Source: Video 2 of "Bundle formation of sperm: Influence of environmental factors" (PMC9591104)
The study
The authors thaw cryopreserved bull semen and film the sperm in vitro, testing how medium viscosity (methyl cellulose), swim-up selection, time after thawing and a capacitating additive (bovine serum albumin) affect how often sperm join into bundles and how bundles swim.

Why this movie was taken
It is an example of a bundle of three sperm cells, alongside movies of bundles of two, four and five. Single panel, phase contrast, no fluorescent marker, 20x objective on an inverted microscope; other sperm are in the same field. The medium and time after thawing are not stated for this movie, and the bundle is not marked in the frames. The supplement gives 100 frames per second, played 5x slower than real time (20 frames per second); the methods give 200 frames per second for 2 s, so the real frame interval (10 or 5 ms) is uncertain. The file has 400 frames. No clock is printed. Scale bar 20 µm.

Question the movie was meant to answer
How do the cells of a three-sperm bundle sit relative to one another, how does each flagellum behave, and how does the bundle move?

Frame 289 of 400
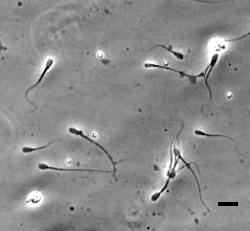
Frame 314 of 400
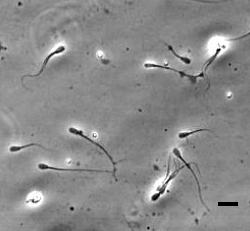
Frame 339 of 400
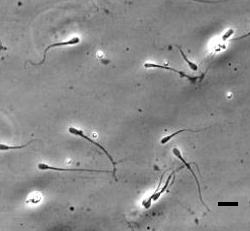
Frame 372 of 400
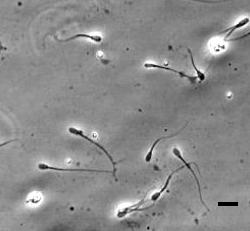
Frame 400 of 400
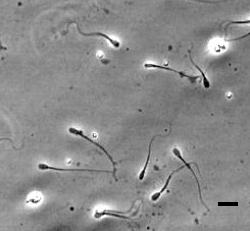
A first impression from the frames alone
A slow swimmer seems to pick up a loose knob on its head, and its heading changes faster around the same time. Seen: the sperm runs onto the clump's end knob. Head and knob merge by about 370, and afterwards the head is larger and darker and leaves the clump. Its axis points about 35-40 degrees below the image horizontal at 320 and about 65 degrees at 372-400. That is a quicker turn than its gentle curve over the earlier movie (my coarse estimate from the contact sheets). It keeps advancing. Inference: the head surface may be sticky enough to take up material in one collision, and the contact or off-centre load may steer the cell. If the knob is a detached head or cell fragment, this could resemble the first step of head-to-head joining, which none of the intact-cell encounters here produced.

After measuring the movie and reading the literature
A sperm passes debris; pick-up not shown
A swimming bull sperm seems to swallow a dark knob from a clump of debris, but a knob-shaped mark is again at its old place in the last three frames, much of the head's darkening comes from a dimmer part of the picture, and its slightly quicker turn began before contact.

The claim rests on one encounter of one sperm in one movie. The first reader saw it run onto a knob on a debris clump, leave with a larger and darker head, and turn more quickly. The encounter is real. Pick-up is not shown, and the quickening came before contact.

First, what counts against this reading. When I added the whole knob digitally to the later head, its measured area rose by only 2-3 px, so head size is a weak test. The real head after contact is about 3.5 px larger and 6 grey levels darker than a head from just before contact would look in the same dim field. That is about what a carried knob would add, though a small roll or focus change would do it too. Between frames 384 and 397 the knob's old position is not the best match.

The knob had already moved. It sits at the clump's tip for the first 300 frames. Between about 308 and 335 the flagella of a swimming pair sweep over it and it tilts into a rod about 9 px long. The change is clear at 328, with the lone sperm still about 16 px away. That the pair bent it is inferred from coincidence.

The sperm covers the rod at about 362-378. The rod's lower end shows beside the head, in place, to about 374. The head's halo then hides it. In 398-400, after subtracting the head, the rod pattern is back at its old place: correlation 0.84 or 0.82 under two subtraction models, first of 360 positions in both. The same test gives 0.96 when the rod is plainly visible and -0.42 before it tilts. This is the main evidence, and it rests on three frames.

Much of the darkening is the field: background falls from about 139 to 113 and head contrast relative to it stays at -95 to -101. Additive head area (34.5 px) matches the opening frames (33.5 px).

The turn rate was 0.49 degrees per frame in 290-345, above the long-run 0.33, but before contact; from 345 on it was 0.35. Bovine sperm that do not roll swim circles set by an asymmetric beat. Whether this cell rolls was not measured.

The source text and Figures 1-5, S2 and S3 show nothing of this event, and sampled frames of three other movies show no equivalent encounter.

The best reading is overlap in projection plus a background gradient. A carried fragment stays possible but unproven.

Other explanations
1. Whole knob carried off (about 5%). For: the merge, the excess size and darkness, no clear rod at 384-397. Against: the rod pattern is back at its old position in 398-400.
2. A fragment carried off (about 15%). For: the same excess; injecting 40% of the rod changes area by only about 1 px, so this would go unseen; a third of core pixels are at or near black. Against: additive area is no larger than at frames 1-110, and the ring residual is what template mismatch would give.
3. Contact or load steers the cell (under 5%). Against: 0.49 degrees per frame before contact, 0.35 from 345 on. Flow from the passing pair or the nearby clump could have caused the earlier quickening; untested.
4. Focus or a small roll darkens and widens the head. Not excluded; it would also explain the excess without pick-up.

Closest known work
Nearest: PMC8387022 (opened, passages): bovine sperm that do not roll swim circles set by flagellar asymmetry. Same: a steady one-sided turn without collision. Differs: rolling and waveform not measured here.
PMC4354980 (opened, passages): mouse sperm, asymmetric beat and loose reversible attachment to surfaces or other cells. Differs: no attachment shown here.
PMC7463926 (opened, passages): bovine head-to-head agglutination without added inducers. Differs: intact cells, not debris.
PMC9591104 (source, opened): bundles adhering by heads.
Left as new: nothing demonstrated.

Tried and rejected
Fixed-threshold head area suggested growth; it is confounded by the falling background. Unchanged area as proof against pick-up was then dropped, because injecting the whole rod changes it by only 2-3 px. Raw frames and a single-pixel residual did not settle the rod's position. First native crops missed the clump through an offset error, redone in a check. Tracks of other sperm lost some cells and were not used as controls.

